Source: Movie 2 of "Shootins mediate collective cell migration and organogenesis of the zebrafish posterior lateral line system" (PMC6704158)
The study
The authors study the shootin family of proteins in zebrafish. Shootin1 was previously known as a cytoplasmic protein of neurons, studied at the leading edge of axonal growth cones. They ask how zebrafish shootins behave in cells, and test in mutant embryos what shootins do in the posterior lateral line, a sensory system on the trunk and tail.

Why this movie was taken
Speckle imaging of actin is technically difficult in living embryos, so the authors used cultured XTC fibroblasts, a Xenopus laevis cell line with large, thin lamellipodia. The cells co-express mRFP-actin (red, reports actin) and AcGFP-tagged zebrafish shootin2 (green, reports shootin2). Fluorescent speckle microscopy follows small fluorescent features over time. Three panels show the same field: left, mRFP-actin; middle, AcGFP-shootin2; right, merge. Images were acquired every 5 s at 28 °C. No clock or scale bar is visible in the frames supplied. No drug or other treatment is mentioned for this movie.

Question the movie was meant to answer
How do the shootin2 and actin signals behave over time near the cell edge, and how do the two compare?

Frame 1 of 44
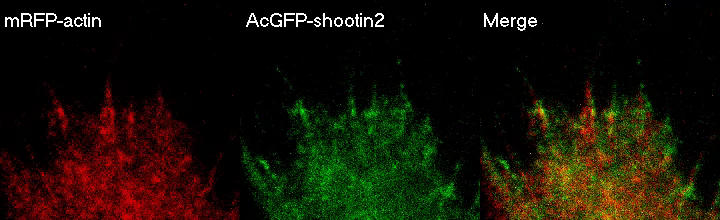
This is the thin edge of a Xenopus XTC fibroblast, a lamellipodium bearing slender, filopodium-like protrusions. In such edges, actin filaments generally assemble with their growing ends toward the membrane, while membrane resistance and myosin pulling drive the network rearward as retrograde flow. With sparse labelling, clusters of labelled actin serve as marks on that moving network. In neurons, shootin1 interacts with flowing actin and couples it, through the adhesion molecule L1-CAM, to the substrate, so that flow is converted into traction (PMC6080949). A little over three minutes of imaging (41 distinct images at 5 s; three of the 44 frames are repeats) will test whether shootin2 features travel with actin, stay anchored, or simply diffuse.

At the start, the cell has an irregular margin with several protrusions: a central one, an oblique one on one side and a far one on the other. mRFP-actin is concentrated in the protrusions, probably as bundles that continue a short way into the lamellipodium, and is abundant in the cell interior. AcGFP-shootin2 spreads through the same region but also gathers in patches at the margin and at protrusion bases, and extends along their shafts, in places reaching fine outer segments where actin is barely detectable. The two overlap only partly, so shootin2 is probably not coating all actin uniformly, although a small constant sideways offset between the two channels exaggerates the mismatch. Some of the diffuse signal may be soluble protein or out-of-focus cytoplasm. One frame cannot show flow or binding.

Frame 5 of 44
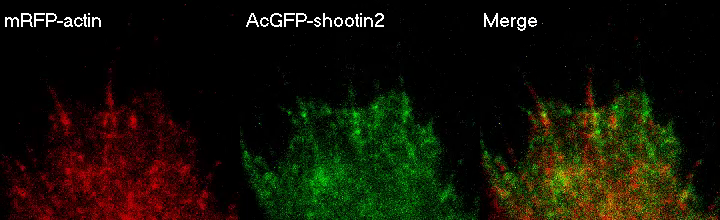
Over these 20 seconds, the actin network streams rearward through protrusions that themselves hold position, while shootin2 rearranges much faster than the actin beneath it. Actin clumps in the central and oblique roots slide steadily away from the edge, by roughly a seventh to a fifth of the spacing between the central and far protrusions. The bundles are therefore treadmilling structures rather than a fixed scaffold: their shape persists because new actin replaces what flows inward. After allowing for this flow, about 70% of the actin pattern but only about 20% of the shootin2 pattern is retained from one image to the next. Much of the shootin2 pool is therefore probably exchanging on and off its binding sites, though image noise exaggerates the turnover of weak spots.

The clearest change is at the root of the central protrusion, where a compact shootin2 patch becomes, within 5 s, a streak with a bright focus deeper in the lamellipodium. That step is about ten times longer than actin moves in the same time, so new binding along the bundle explains it better than carriage. A similar streak trails inward from the protrusion beside it. The streak's sideways displacement from the actin bundle is largely the constant offset between the two channels. Shootin2 meanwhile fades from the fine outer segments, although actin still fills two shafts, so bundled actin alone does not seem to fix where shootin2 gathers.

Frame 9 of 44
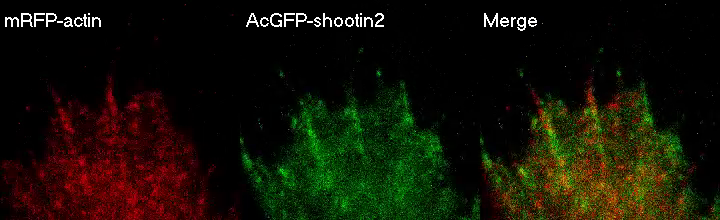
Shootin2 is now concentrating along the protrusion roots and their inward extensions, by local recruitment that is followed, while it stays bound, by rearward drift with the actin. At the central root, the outer of two shootin2 foci moves inward over about 10 s at close to the speed of the actin in that bundle. The inner focus shifts less regularly. Both dim over the next 5 s and give way to a thin streak. This fits transient binding to flowing filaments, although two foci followed for three images are weak evidence on their own.

Beside it, separate shootin2 patches behind the oblique protrusion are replaced within 5 s by one long, narrow streak. It aligns with that protrusion's actin bundle and partly overlaps it, but runs deeper than the distinct actin signal. This change is too fast for carriage on the network; rapid binding along existing filaments would explain it, though a small focus shift could also sharpen the streaks.

Shootin2 puncta also reappear ahead of the margin, where actin is barely detectable. They probably mark thin filopodial tips. The main protrusions persist with actin sliding inward through them, and the edge makes no clear net advance.

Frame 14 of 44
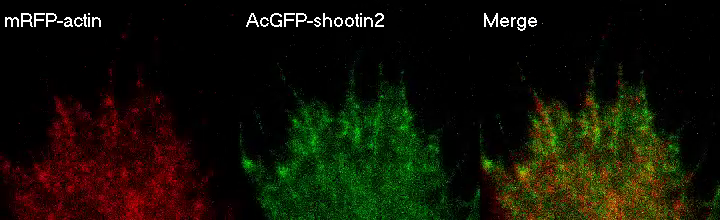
Shootin2 assembles only briefly on each protrusion root, so the same bundle gains and loses it within 5 to 15 s, while the actin in that bundle keeps flowing rearward. The long streak behind the oblique protrusion first empties near the edge, leaving a deeper patch, and has largely gone 10 s after the start. Meanwhile shootin2 builds up at the central root as two foci, becomes one bright streak overlapping the actin bundle, then shrinks to a dimmer focus.

In both places the remaining signal lies deeper than before. At the central root, the inward shift over the last 5 s is of the same order as the actin's movement, so carriage on flowing actin is plausible, although earlier loss of shootin2 near the edge would also contribute and no compact actin speckle travels with this focus. Local recruitment followed by rearward movement and release is probably the simplest combination.

Between the central and far protrusions, shootin2 now lines a thin shaft where only an outlying punctum stood, with actin spots along it and a faint shootin2 streak at its root. This supports the reading that such puncta mark filopodia.

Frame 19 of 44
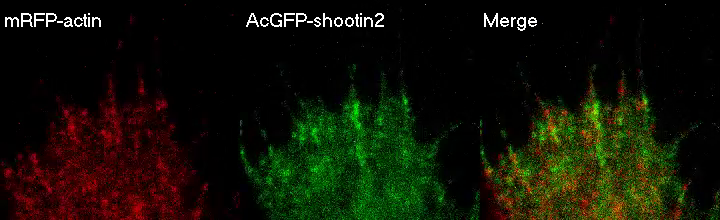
Shootin2 goes through a second round of loss and re-assembly at the central root, so an actin bundle that is itself continuously renewed by flow can recruit it repeatedly. The focus left from the first round moves a little farther in as it broadens into a compact patch for about 5 s, then breaks up. Shootin2 next reappears at the margin, at the protrusion base, and within 10 s becomes a bright streak running far into the lamellipodium.

This round fills from the edge inward, the direction in which actin is visibly flowing. However, the last extension covers much of the streak's length in one 5 s step, roughly ten times farther than actin moves in that time, so rapid binding along the bundle fits better than carriage. Its outer part overlaps actin; its deep part again outruns the distinct actin signal.

Patches behind the outermost protrusion on one side brighten and partly overlap actin as the central streak forms, then weaken, so roots probably cycle independently. On the opposite flank, shootin2 now lines a thin, curved process with little detectable actin. At the far protrusion, a bright actin clump appears at the margin and starts to slide inward, joined by a shootin2 spot just on its edgeward side. The protrusions themselves hold position.

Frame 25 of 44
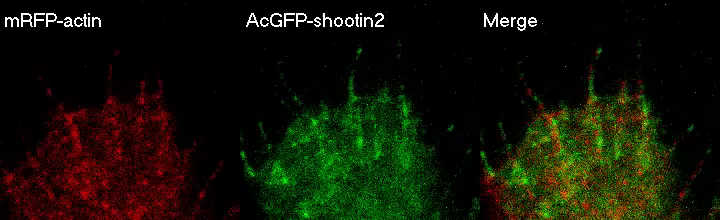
At the far protrusion, shootin2 now travels with flowing actin: a compact actin clump behind the margin and a bright shootin2 spot just edgeward of it move inward together over about 25 s, at similar speeds and by roughly a fifth of the spacing between the central and far protrusions. This is the clearest case so far of shootin2 riding the retrograde flow, although the spot is not exactly on the clump and varies in brightness, so its molecules may still be exchanging.

At the central root, shootin2 again empties while actin keeps streaming through. The long streak breaks into segments within 5 s, re-forms as shorter streaks and patches, then leaves a focus well behind the bare margin. That last inward jump is about ten times the actin's step, so release near the edge and binding deeper in explain it better than carriage. The apparent pause just before the end is a repeated image, not stable binding.

Behind the oblique protrusion, shootin2 lines an actin bundle and then thins out, yet the bundle remains distinct, again showing that bound shootin2 turns over faster than the filaments.

Shootin2 also fills the central shaft out to a bright tip focus. Actin spots already lay farther out, so this probably reflects loading of an existing filopodium rather than growth. The curved flank process loses its continuous shootin2 lining, leaving a punctum.

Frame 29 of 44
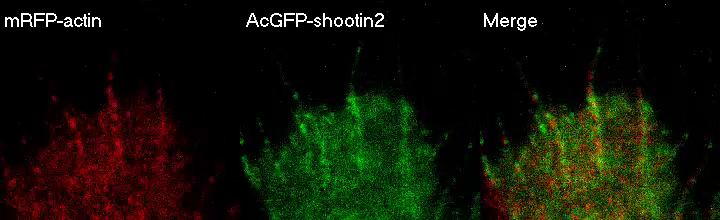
Shootin2 starts a third cycle at the central root, re-forming from the margin inward while actin speckles in the bundle continue to flow rearward. In the first 5 s the deep focus there and its neighbour are replaced by signals a similar distance farther in, then the neighbour fades and the first becomes a diffuse patch that hardly shifts. That shared step is seven to eight times longer than actin travels in 5 s, so it is not simple carriage; simultaneous release and rebinding is more likely. By the end, bright shootin2 fills the protrusion base and runs inward, overlapping a more distinct actin streak.

The root of the oblique protrusion runs ahead of it: shootin2 coats its actin bundle within 5 s, breaks up over the next 10 s, then returns as narrow strands. This again suggests independent, rapid recruitment onto existing filaments.

Shootin2 thins along the central shaft but keeps a tip punctum, while actin becomes more distinct lower down. A short actin process nearby disappears and the margin there becomes smoother; its actin appears to have flowed in without being replaced, so it may have retracted or merged into the lamellipodium, though loss of focus is possible.

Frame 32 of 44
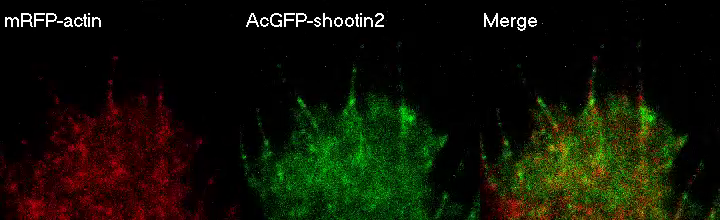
Shootin2 redistributes toward the cell edge at two roots, against an actin flow that continues rearward beneath it, so carriage on the network cannot explain these changes alone. At the far root, a long streak sharpens within 5 s, then shortens as shootin2 builds up near the margin into a bright patch, mostly beside the actin bundle. Local binding at the edge with release deeper in would account for this; a membrane-linked partner is one possible site.

At the central root, actin speckles keep sliding inward while the third cycle splits: shootin2 compacts at the protrusion base after 10 s, then dims, and a separate deep streak persists at about the same depth instead of moving with the actin. Distinct actin in this inner bundle fades, unlike in earlier cycles, through disassembly, bleaching or a focus shift.

Across from it, shootin2 patches give way to a line along the oblique protrusion. The central shaft loses its shootin2 tip punctum while actin remains farther out. On the flank, the margin forms a shootin2-rich point with an actin spot near its tip, probably a small local protrusion.

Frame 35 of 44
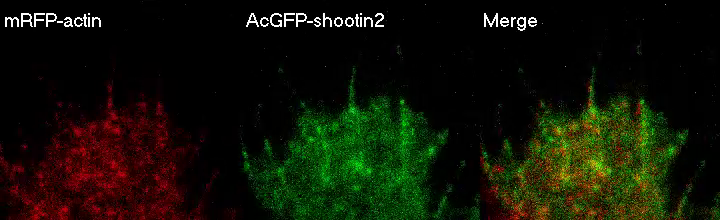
Shootin2 now assembles deep in the lamellipodium at three neighbouring roots, mostly within the last 5 s, so its recruitment is not confined to the edge. At the far root, the marginal patch breaks into segments, compacts near the edge after 10 s, then gives way to a streak running far inward. That jump is far longer than the actin's movement in 5 s and favours rapid binding along a pre-existing track. Behind the oblique protrusion, the shootin2 line fragments into patches, then a new inner streak appears.

At the central root, the base empties while the deep signal goes from streak to patch, shifting slightly farther inward before brightening where it overlaps actin. The small shift suits the rearward flow still visible in the actin speckles, but the brightening requires extra binding or clustering.

Between the central and far protrusions, the cell front has begun to withdraw while actin keeps flowing at about the same speed, so filament assembly at that margin probably no longer keeps up with the flow.

Shootin2 lines the central shaft while the shaft's distal actin spot disappears, so their distributions still differ. The flank point persists and gains an inward shootin2 streak, supporting a small local protrusion.

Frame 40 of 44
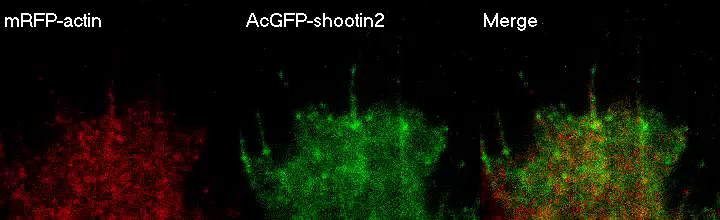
Shootin2 shifts back toward the protrusion bases, completing another rapid cycle of release and reassembly. The deep patch behind the central root has gone by the first distinct new image, while a short streak appears nearer the margin; the preceding unchanged step is a repeated image, so it does not show stable binding. After a mostly diffuse phase, shootin2 gathers at the central base and compacts there. This outward redistribution runs against actin that is still sliding inward, so release deep in the lamellipodium and fresh binding near the edge explain it better than carriage.

At the far root, the long streak brightens near the margin, dims, then condenses into a focus at the base although its actin bundle becomes indistinct. Across from it, shootin2 briefly re-lines the oblique protrusion before breaking into puncta. The central actin shaft persists.

The front between the central and far protrusions withdraws further although actin flow does not speed up, which points to weaker assembly at that margin. The flank point blunts into a rounded margin edged with shootin2 puncta, so that protrusion was short-lived, through retraction or filling-in beside it.

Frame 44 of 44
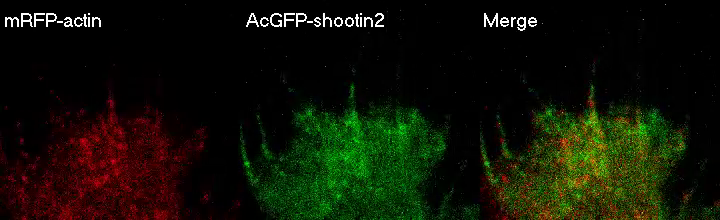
Shootin2 disperses from its compact sites while the central protrusion keeps its actin shaft, through which actin speckles continue to slide inward, so the movie ends with the same mismatch in turnover. At the central base, the focus broadens within 5 s, brightens again as a wider patch, and then extends diffusely inward. A separate oblique streak forms deep behind it after 10 s and spreads out over the next 10 s, without a visible track linking it to the base. At the far root, the focus gives way to a deeper patch, then shootin2 regathers near the margin. Together these favour repeated local binding and release; unlike actin, the shootin2 pattern as a whole shows no measurable rearward shift in this interval.

On the opposite flank, shootin2 leaves the foci at the bases of two curved processes and lines their shafts more evenly, with sparse actin spots alongside. In the central shaft it withdraws from the outer part, while faint actin remains farther out. Between the central and far protrusions the cell front withdraws further, at close to the speed of the actin flow, so assembly at that margin has probably become too slow to hold the edge.

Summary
The lamellipodium of this XTC fibroblast carries a continuous rearward flow of actin. Actin speckles slide inward in the network, the protrusion roots and the shafts from the first image to the last, at a nearly constant speed: at the roots, about one spacing between the central and far protrusions in two and a half minutes. The protrusions look stable because new actin replaces what flows away. Onto this moving network shootin2 repeatedly gathers and lets go.

At 0 s, shootin2 is diffuse in the lamellipodium, with patches at protrusion bases and along shafts. Leaving out three repeated frames, it forms streaks and foci at the central root by 20–60 s, reassembles into a long streak by 85 s, empties by 110 s and refills by 130 s. Neighbouring roots change on their own schedules. Around 145–180 s, shootin2 gathers alternately deep in the lamellipodium and near the edge, and by 200 s its compact sites spread out.

The front between the central and far protrusions withdraws in the last third of the movie, by about two fifths of their spacing, while actin flow stays steady; assembly at that margin has probably weakened. A flank lobe bulges locally.

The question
Shootin2 and actin share protrusions and bundle roots, and both move rearward, but they differ in how long their features last. Averaged over the movie, the part of the shootin2 pattern that can be followed drifts inward at the actin speed at most roots. At the far root, a shootin2 spot and an actin clump travel together for about 25 s (frames 19–25). Speckles of another family member, shootin1b, also move at the actin flow speed in dendritic cells (PMC12533206).

Most shootin2 features are shorter-lived. Over 5 s, allowing for flow, about 70% of the actin pattern is retained but only about 20% of the shootin2 pattern. Streaks that lengthen abruptly (frames 4, 19, 35), foci that jump inward about ten times farther than actin moves (frames 23–26) and signal that returns toward the edge (frames 32, 40) require binding and release. Shootin2 therefore probably rides the flow while bound, but usually exchanges before it has travelled far. Noise limits tracking, a small constant sideways offset between the channels affects fine overlap, and without a scale bar the speed cannot be given in absolute units.

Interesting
First, shootin2 features are unusually brief for the family. In companion movies of shootin1 and shootin3 in the same cell type, roughly 60–75% of the shootin pattern is retained over 5 s, as for actin, and moves with the flow. Shootin2 may bind actin more weakly, or this cell may hold more soluble shootin2. Confidence is moderate for the difference, since each is one movie, and low for the cause. Single-molecule lifetimes at matched expression would test this.

Second, neighbouring roots gain and lose shootin2 out of step (frames 14–29), suggesting local control of binding, perhaps by phosphorylation or membrane partners. Confidence is moderate for independent timing and low for the cause. Kymographs of many roots, FRAP and phosphorylation-site mutants would test this; a membrane marker would control for focus changes.

Third, shootin2 lines filopodium-like shafts and sometimes marks their tips where actin is barely detectable (frames 1, 14, 25, 44). It may bind the membrane or a tip complex, or sparse labelling may hide actin. Confidence is moderate for the pattern and low for the mechanism. Dense actin labelling, a membrane marker, fascin or myosin-X and actin-binding mutants would separate these.

